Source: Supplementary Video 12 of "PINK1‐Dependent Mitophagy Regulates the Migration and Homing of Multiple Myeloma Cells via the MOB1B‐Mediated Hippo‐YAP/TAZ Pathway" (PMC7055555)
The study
The authors change the level of PINK1, a mitochondrial kinase involved in mitophagy (autophagy of mitochondria), in human multiple myeloma cells and test what this does to the cells in culture and in mice.

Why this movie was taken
It is one of three intravital recordings of the skull (calvarial) bone marrow of living, anaesthetised NSG mice; the other two show cells with empty vector and cells with PINK1 overexpression plus PINK1 shRNA. Here the MM.1S cells carry a PINK1 overexpression vector (label: PINK1 OE). They were labelled with DiR, a lipophilic dye (shown in blue), and injected into the tail vein about 2 h before filming. Single panel, confocal microscopy through the skull, described as real-time. Printed labels mark the central vein (bottom centre) and the lateral regions (left and right). FITC-dextran (green) labels vessels in the paper's still images; only blue is evident in the two frames checked. Scale bar 75 µm. No clock is printed and the frame interval is not stated.

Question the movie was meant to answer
Where in the calvarial vessels and marrow are the labelled PINK1-overexpressing cells seen about 2 h after injection, and do they move?

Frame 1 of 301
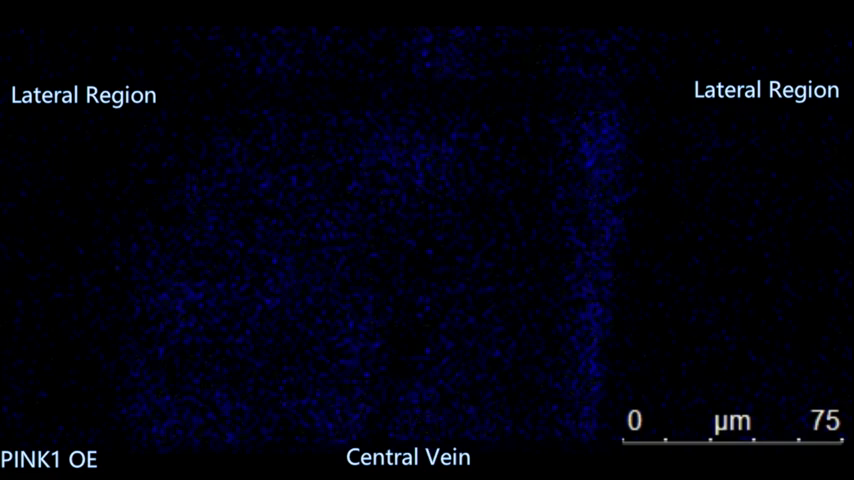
Human MM.1S myeloma cells injected into the blood are being followed in the mouse skull marrow, where a large central vein drains the thin-walled sinusoids of the lateral regions. In other intravital work, circulating myeloma cells slow on this endothelium, using selectins, integrins such as VLA-4 and the CXCR4 response to marrow CXCL12, and then some cross into the marrow. PINK1 normally accumulates on depolarised mitochondria and, with Parkin, marks them for autophagy. Overexpressing it could change the energy supply or signalling that adhesion and migration need, and this movie tests whether such cells stay in the vein or reach the lateral marrow.

At this moment, about 2 h after injection, the DiR signal is weak and lies mostly in the central territory, with a denser strip, roughly 15 µm wide, along one side; both lateral regions are nearly empty. Myeloma cells should measure about 10–15 µm, but the grains here are only a few micrometres, so none can be called a cell, and much may be detector noise. The strip might be cells or dye-bearing membrane near the vein wall, but without visible FITC-dextran I cannot place that wall. One frame cannot separate flowing from arrested cells.

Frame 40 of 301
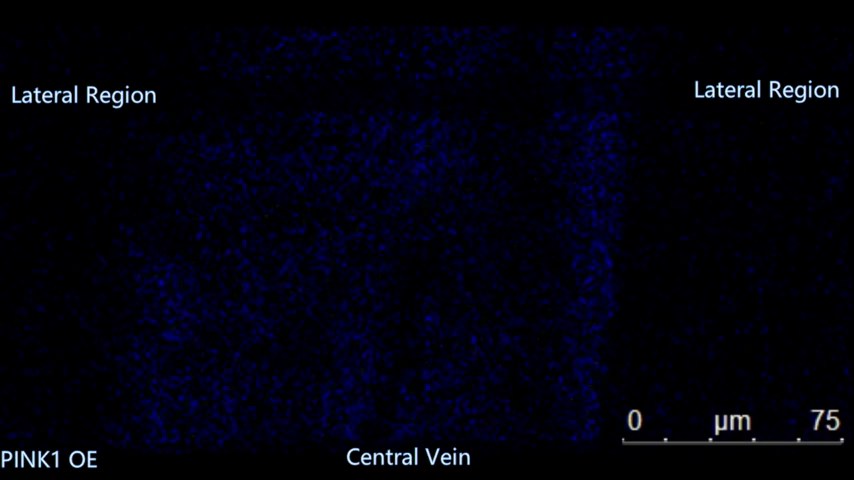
The PINK1-overexpressing myeloma cells show no detectable arrival, arrest or crossing into the marrow over this interval. The DiR signal keeps the same coarse layout, a diffuse central haze plus the denser strip, and both lateral regions stay nearly empty. No compact 10–15 µm body appears, lingers or passes through, whereas in the companion movie of empty-vector cells bright, cell-sized bodies repeatedly cross the field.

What persists still tells us something. Each scan is held for two or three frames, and with every new scan the fine grains rearrange while the strip and haze keep their places. The grains are therefore probably detector noise on a weak signal with a fixed outline. That outline could be tissue, or vessels filled by something too fine to resolve, such as shed dye or a dense stream of blurred cells. Out-of-focus adherent cells and autofluorescence are also possible. The empty lateral regions fit poor entry into the marrow, but they could equally mean that few labelled cells reached this field. They are not yet evidence that PINK1 blocks homing.

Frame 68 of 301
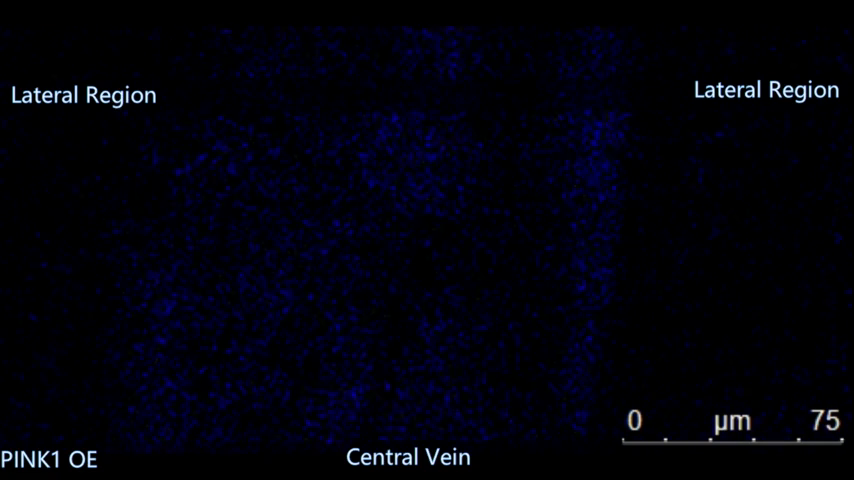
The PINK1-overexpressing myeloma cells again show no resolvable arrest, crawling or entry into the marrow, and the lateral regions stay nearly empty. Most changes in the DiR signal are scan-to-scan flicker. The last scan differs a little: the signal drops by roughly 13%, and the lower strip and the dark gap in the lower haze lie about 2–4 µm closer to the centre, so the tissue or focal plane may be starting to move.

The fixed pattern says less about flow than it seems to. The dark gap between parts of the haze stays open, which fits weakly fluorescent tissue, but vessels filled by steadily flowing dye or unresolved cells would keep the same outline, with an unlabelled wall or septum between them. Only separate bright cells can be ruled out.

Timescale limits what this stillness means. If the recording is truly real-time, these 28 frames cover about a second, whereas in other systems crossing the endothelium takes minutes or longer. The absence of outward movement therefore cannot show whether PINK1 impairs migration.

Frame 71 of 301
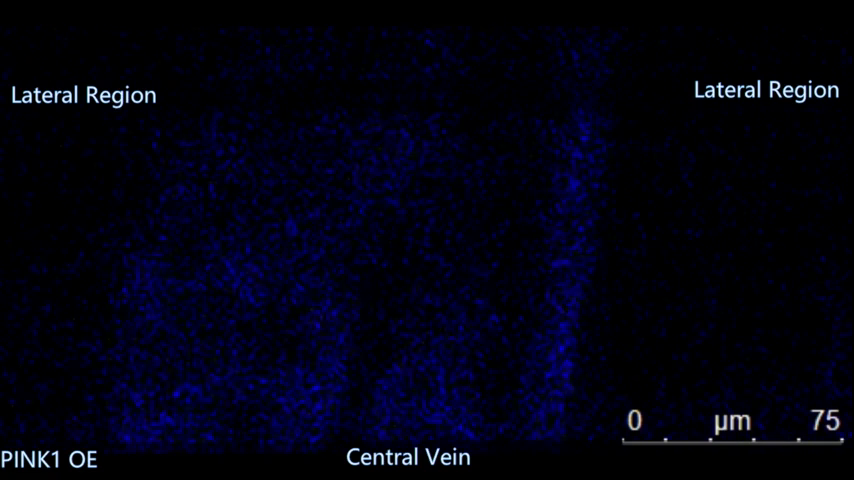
The signal shifts abruptly, probably because the tissue or focal plane moved rather than because myeloma cells migrated. One scan is held until the final step. Then the upper strip sits about 7 µm closer to the centre and the lower strip about 9 µm, and the dark gap in the lower haze moves about 6–7 µm the same way. The strip brightens, and the lower haze roughly doubles. Crawling cells would be unlikely to move together in one jump, whereas breathing could displace the tissue, and a depth change could brighten it.

This shared shift shows that the outline belongs to the animal rather than to a fixed optical background. It does not say whether that outline is tissue or the contents of vessels, nor does it separate adherent cells from shed dye or autofluorescence. No 10–15 µm cell is resolved. The lower part of the lateral region beyond the strip brightens diffusely with everything else, which looks like the same displacement, not cells entering marrow.

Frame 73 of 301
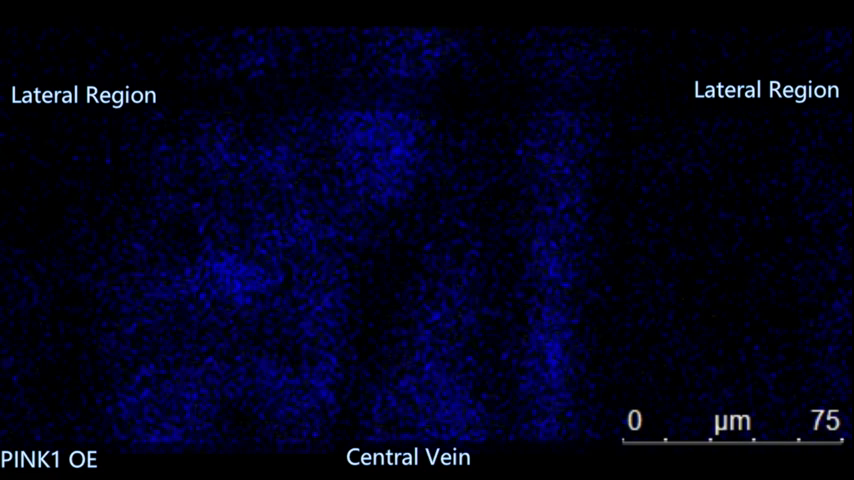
The marrow probably moved further through the focal plane, brightening almost everything at once, though newly arrived myeloma cells cannot be fully excluded. After one held-over scan, two patches brighten abruptly where fainter signal already lay. The strip also brightens along its length, the signal rises about 1.4-fold overall, and even the nearly empty lateral regions brighten diffusely. The upper strip sits about 6 µm closer to the centre, its lower part only about 2 µm, and the dark gap hardly moves. That uneven shift fits a tilt or depth change better than simple sideways displacement; a change in light level could add to the general rise but would not move the strip.

The upper patch is about 25 µm wide and its signal continues beyond the printed-label band, so it is probably part of a longer structure, perhaps a vessel. The other is about 12 µm across in its narrow direction, close to cell size, but too blurred to call a cell. If they persist in place, adhesion becomes plausible; if they fade with the tissue, depth change is more likely. No cell is seen entering the lateral regions.

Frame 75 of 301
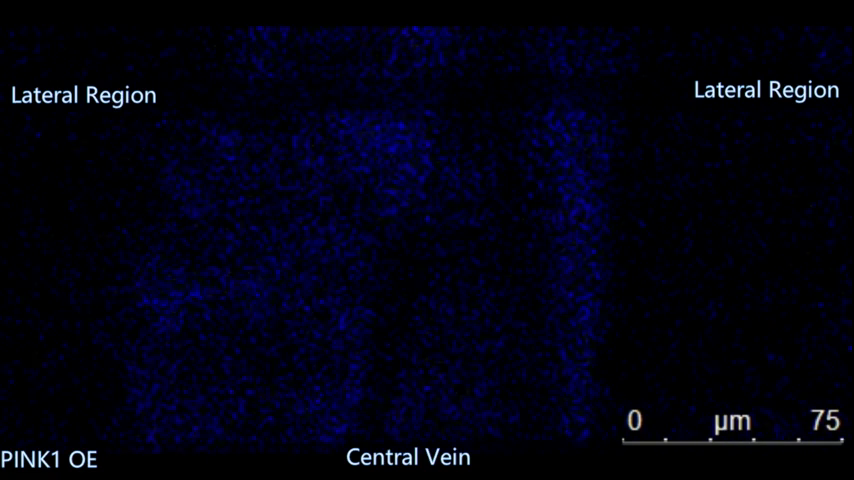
The marrow probably swung back, taking the brightest signal partly out of focus, rather than myeloma cells letting go of the vessel wall. One scan is held, then the upper strip sits about 7 µm farther outward, its lower part about 10 µm, and the lower dark gap about 7 µm, reversing the earlier shift. The upper patch dims but stays nearly in place, while the other leaves only a faint, spread remnant, and the lower haze and both lateral regions fade too. Separate cells detaching would be unlikely to coincide with this broad displacement and dimming. An out-and-back movement fits breathing, though without a clock its rhythm cannot be tested.

The lost patch therefore gives no evidence of stable adhesion, but does not disprove it: an attached cell could have left the focal plane, and a passing cell remains possible. No PINK1-overexpressing cell is resolved entering the lateral regions.

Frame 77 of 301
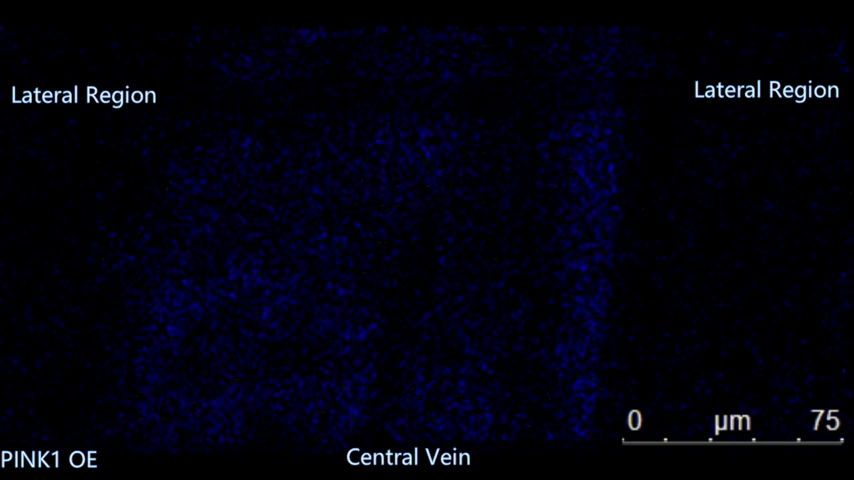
The marrow probably kept moving in the return direction, and neither bright patch has lasted in a way that would identify an arrested myeloma cell. After one held-over scan, the upper part of the strip lies about 5 µm farther outward while its lower part moves less than 2 µm, again suggesting tilt or local deformation. The upper patch loses most of its excess brightness. The lower haze thins slightly without forming a compact cell.

The upper patch brightened, dimmed and then nearly merged with the haze over successive distinct scans. That decline alongside the strip's displacement fits a structure leaving focus better than one cell being swept off by blood, although detachment or slow passage cannot be excluded. The strip survives as an outline fixed in the animal, whether tissue or a filled vessel. The lateral regions gain no resolvable PINK1-overexpressing cell, so the outward shift is not evidence of homing.

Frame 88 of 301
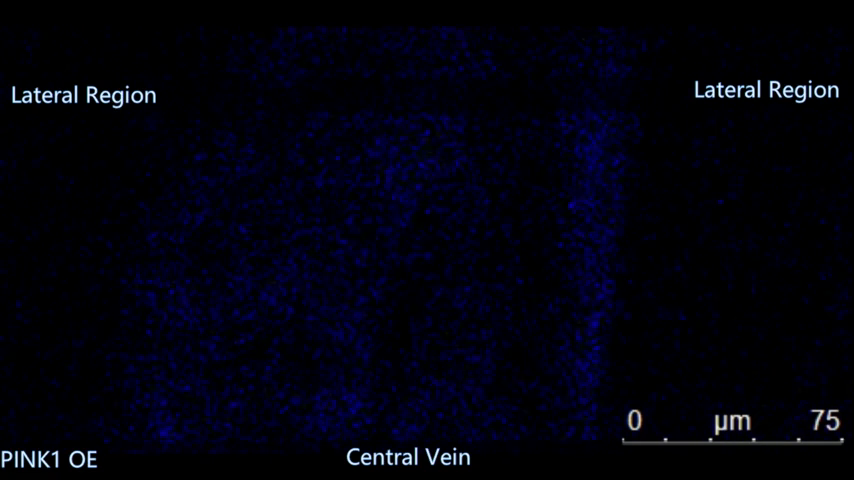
The marrow appears to have settled after its brief displacement, and the signal has returned to roughly its earlier layout without any myeloma cell visibly arriving or leaving. The strip stays put, wavering by about a micrometre, and the dark gap remains open. Total signal is still slightly raised at the start and drifts down by about 7%, as if the tissue were easing back to its resting depth. Small brighter spots near the base come and go at flicker level, so they are not evidence of cells moving.

This recovery supports the view that the jump was a transient tissue or focus movement, because a real redistribution of cells should have left a lasting change. It shows that the strip's outline is fixed in the animal; adherent cells, dye filling a vessel and autofluorescence remain indistinguishable. The lateral regions still contain no resolvable PINK1-overexpressing cell. That is consistent with poor entry into the marrow, but without resolved cells it cannot show that PINK1 blocks it.

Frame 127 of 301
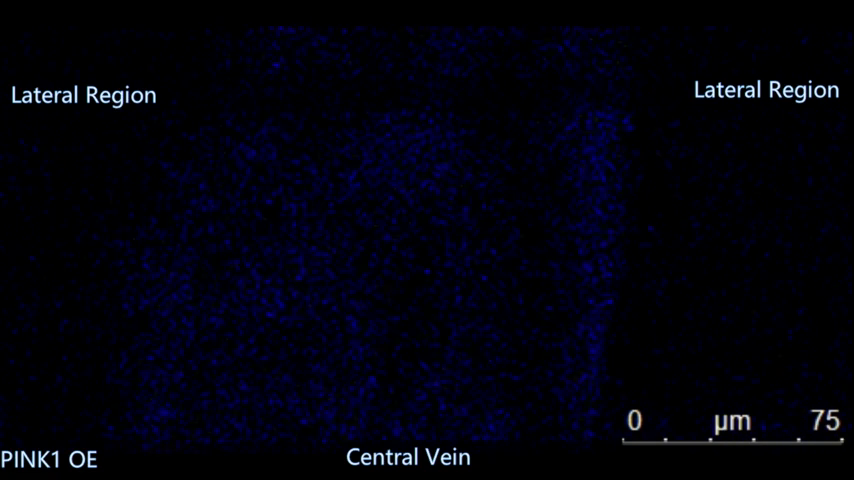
The PINK1-overexpressing myeloma cells again show no resolvable arrival, arrest or movement into the lateral marrow. The strip keeps its place beside the central haze, wavering by about a micrometre, and no bright body of 10–15 µm appears in any scan, not even briefly. The signal drifts down by a few per cent, completing the slow settling that followed the jump, so labelled material is not visibly accumulating or washing out.

The quiet spell limits the rhythm of whatever moved the marrow. The heartbeat and fast breathing would have displaced it again by now at any plausible playback speed. A slow breath is not excluded: in the companion movie of empty-vector cells the whole field brightens and recovers about every 50 frames, so similar movements a little farther apart would leave a gap like this one.

The fixed outline does not reveal whether cells adhere there, and the empty lateral regions add no new evidence that PINK1 limits homing.

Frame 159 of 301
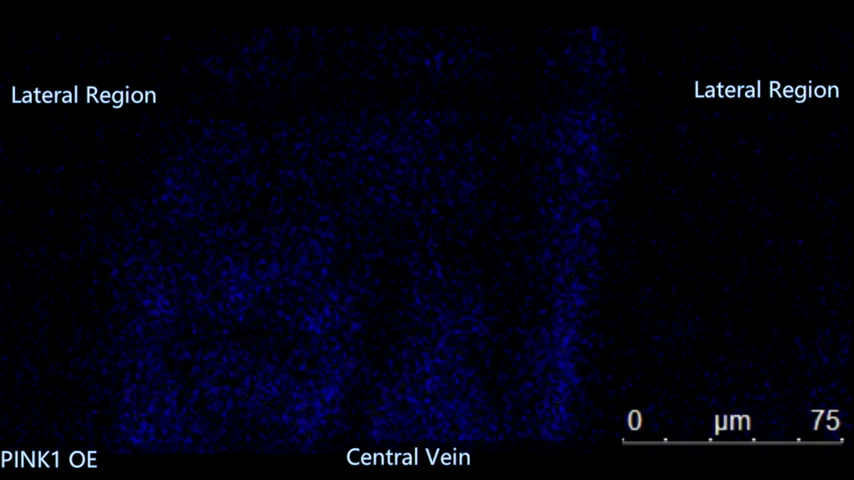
The marrow has probably been displaced again, bringing more of the signal near the base into focus, rather than myeloma cells gathering there. The strip and haze hold their layout until an abrupt change at the end, apart from a slight dimming one scan before it, which also preceded the first jump. The lower strip then lies about 9 µm closer to the centre and its brightness doubles, the upper part moves about 7 µm without comparable brightening, and the lower haze brightens unevenly around dark gaps. The lower lateral region beyond the strip also brightens diffusely. Independently arriving cells would be unlikely to coincide with that shift, although some arrival cannot be excluded.

The direction, size and low-lying brightening match the first jump, 88 frames earlier. Recurrent movement such as slow breathing under anaesthesia is therefore more plausible than one twitch, though two events do not establish a rhythm. The repeat again ties the outline to the animal. No 10–15 µm cell is resolved, and the lateral regions gain no clear PINK1-overexpressing cell.

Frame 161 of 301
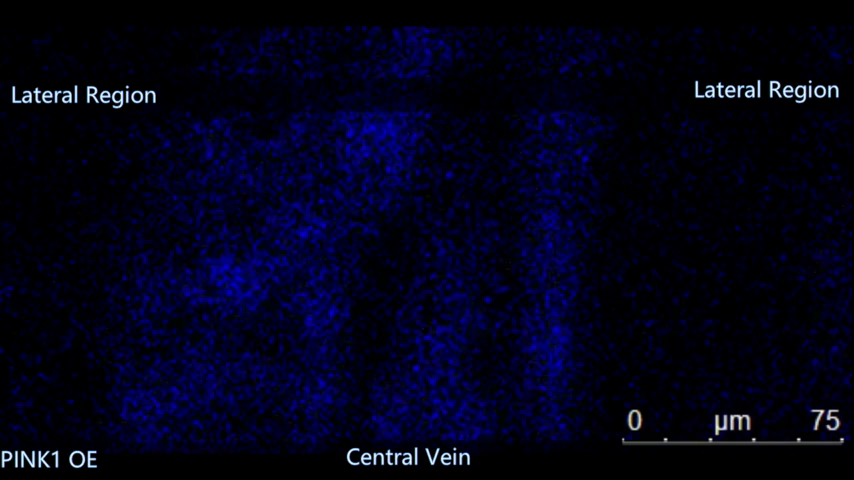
The marrow has probably moved further through the same displacement as in the first episode, carrying signal in the upper central haze into focus, rather than myeloma cells arriving together. After one held-over scan, two patches brighten at once in the same places as before, with a fainter diagonal band between them. The strip brightens too, and both lateral regions rise diffusely. The upper strip lies about 8 µm closer to the centre, its lower part only about 3 µm, and the dark gap stays open.

The order matches the earlier one: the strip shifts first, then two patches appear. The fine grain pattern is new, however, so this is a fresh event and not a replayed stretch of recording. New cells would be unlikely to repeat such a sequence at the same two sites, so fixed structures that enter focus become more plausible. The patches and band may be a tributary vessel, although attached cells, dye in its lumen and autofluorescence still look alike. No PINK1-overexpressing cell is resolved entering the lateral regions.

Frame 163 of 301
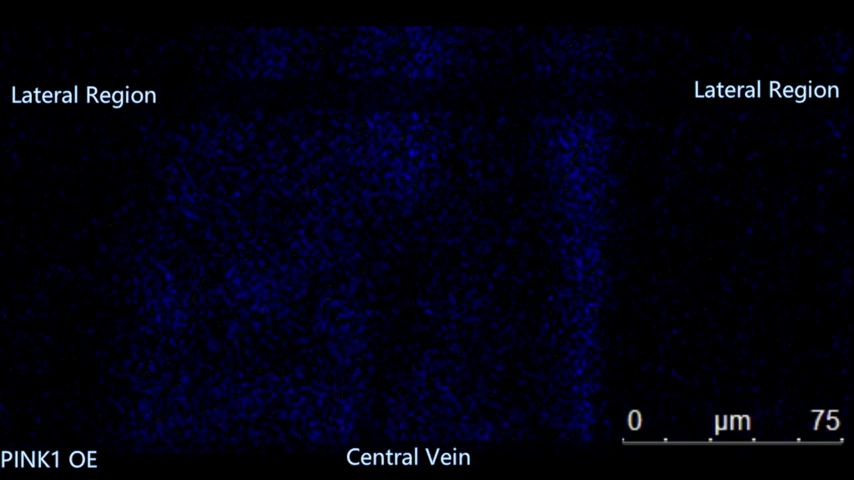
The marrow is probably swinging back, carrying the signal out of focus, rather than myeloma cells letting go of the vessel wall. After one held-over scan, the strip lies about 10–11 µm farther outward along its length. Both patches dim at once, leaving faint remnants, and the strip, lower haze and lateral regions dim with them. Such a field-wide change, coupled to a shift, fits a return in depth or tilt better than bleaching, and simultaneous detachment of many cells is unlikely.

The out-and-back sequence now follows the first episode step for step, 88 frames later, while its grain pattern is different. The marrow has therefore gone through the same movement twice, as slow breaths would make it do. Each cycle returns the outline to its place, which shows that the structure is fixed in the animal but not what fills it.

No PINK1-overexpressing cell is resolved adhering or entering the lateral regions.

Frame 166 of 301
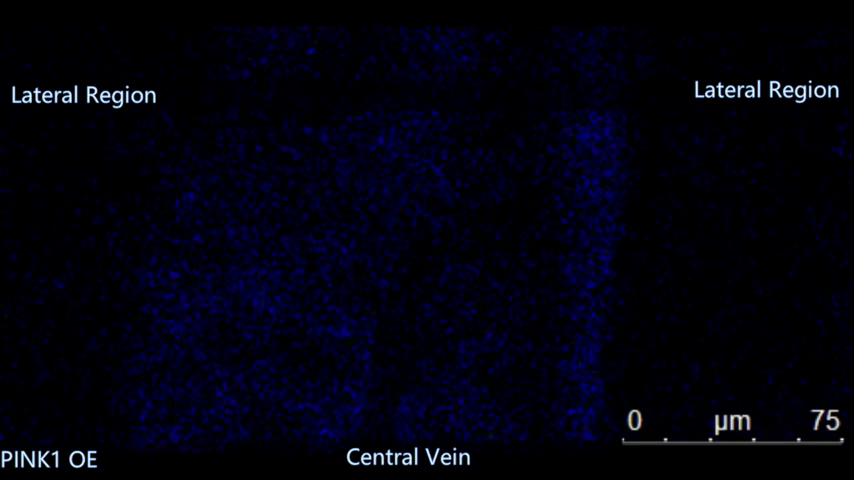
The marrow probably completed its return swing, carrying the signal farther out of focus rather than moving myeloma cells outward. The scan is held through frame 165. Then, in one step, the upper part of the strip lies about 4 µm farther outward, while its lower part moves little more than 1 µm, which again suggests tilt or local deformation. The upper patch loses most of its excess brightness and nearly merges with the haze, and the dark gap in the lower haze stays open.

This is the same final stage as in the first episode. It comes 89 frames later instead of 88 only because one scan was held for an extra frame: counted in distinct scans, the stages are equally spaced. A movement this regular suits breathing under anaesthesia better than occasional twitches.

No PINK1-overexpressing cell is resolved in the lateral regions, so the outward shift is not homing.

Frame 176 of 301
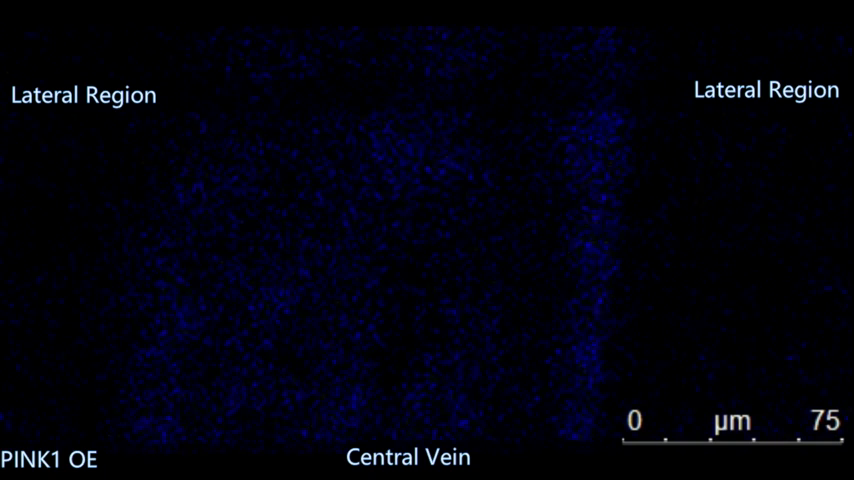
The marrow has probably settled back after its second displacement, and no myeloma cell is seen arriving, leaving or crawling. In the first distinct scan after the swing, the patch in the upper haze is evident again and the lower haze fills unevenly. From then on the strip holds its place, wavering by about a micrometre. The haze thins as total signal falls by roughly 10% over this interval, the same slow tail that followed the first displacement, so it looks like the tissue easing back to its resting depth and not labelled cells washing out.

The outline therefore survives a second, independent disturbance, as a structure fixed in the animal should. That does not separate adherent cells from dye filling a vessel or autofluorescence. The lateral regions still contain no resolvable PINK1-overexpressing cell, which adds no new evidence about homing.

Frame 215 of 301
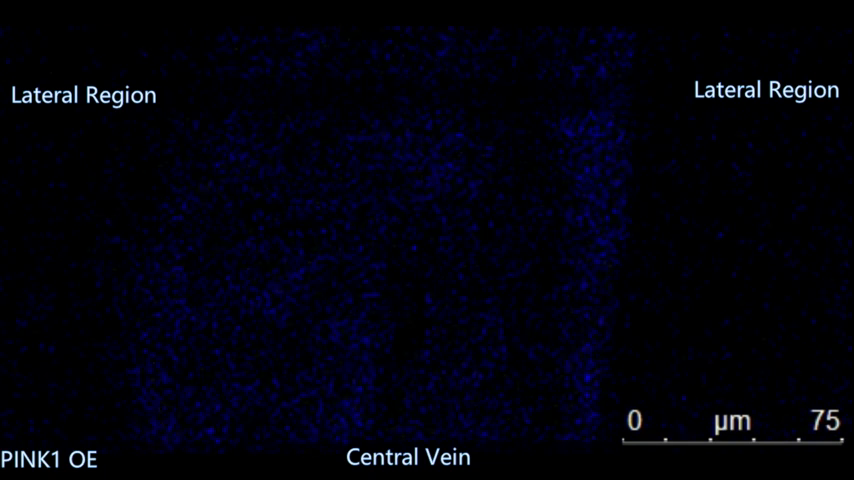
The PINK1-overexpressing myeloma cells again show no resolvable arrival, arrest or movement into the lateral marrow. The strip stays beside the central haze, wavering by about a micrometre. The upper patch and the lower haze brighten and thin slightly between scans, and after the slow settling ends the signal is level. Labelled material is therefore neither building up nor washing out detectably, and no bright body crosses even for a single scan.

This second quiet spell follows the second displacement much as the first followed the first, which fits slow, regular breathing. If so, another shift is due near frame 247.

The persistent layout suits a structure fixed in the animal, but not specifically adherent cells. The nearly empty lateral regions add no new evidence that PINK1 limits homing, partly because this field is narrow: only about 45–75 µm of tissue lies beyond the signal on each side.

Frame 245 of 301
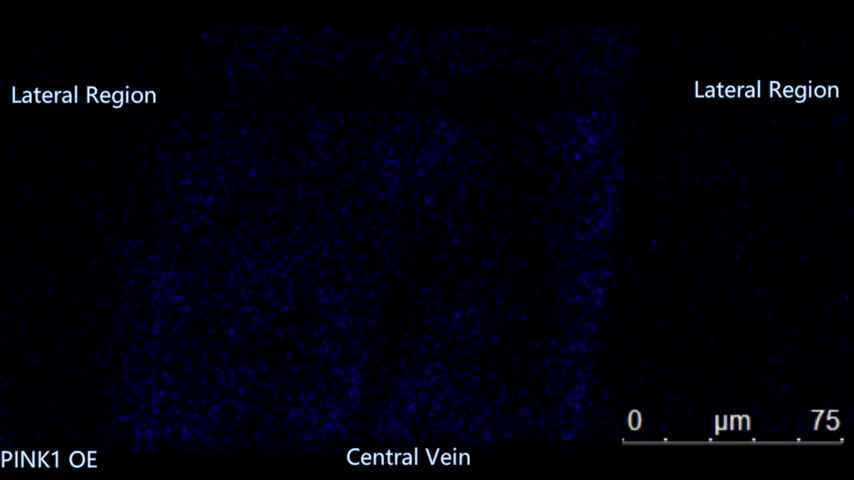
The marrow has probably begun a third displacement, carrying the signal slightly toward the centre rather than myeloma cells crawling. The layout holds until the last scan. By frame 245 the lower strip lies about 4 µm closer to the centre, the upper strip only about 1 µm, and the dark gap in the lower haze, now slanted, about 5 µm. The upper haze and strip look dimmer. The lower strip and gap move together and well beyond their earlier wavering, so this is unlikely to be noise.

The timing fits the shift expected near frame 247, and slight inward movement of the lower strip with dimming also preceded the first jump. The lower strip has not yet brightened as it did in both earlier jumps, so the scan may have caught the movement at an earlier phase. Whether the jump and then the two upper patches follow will test this.

No PINK1-overexpressing cell is resolved arresting or entering the lateral regions, so homing remains untested here.

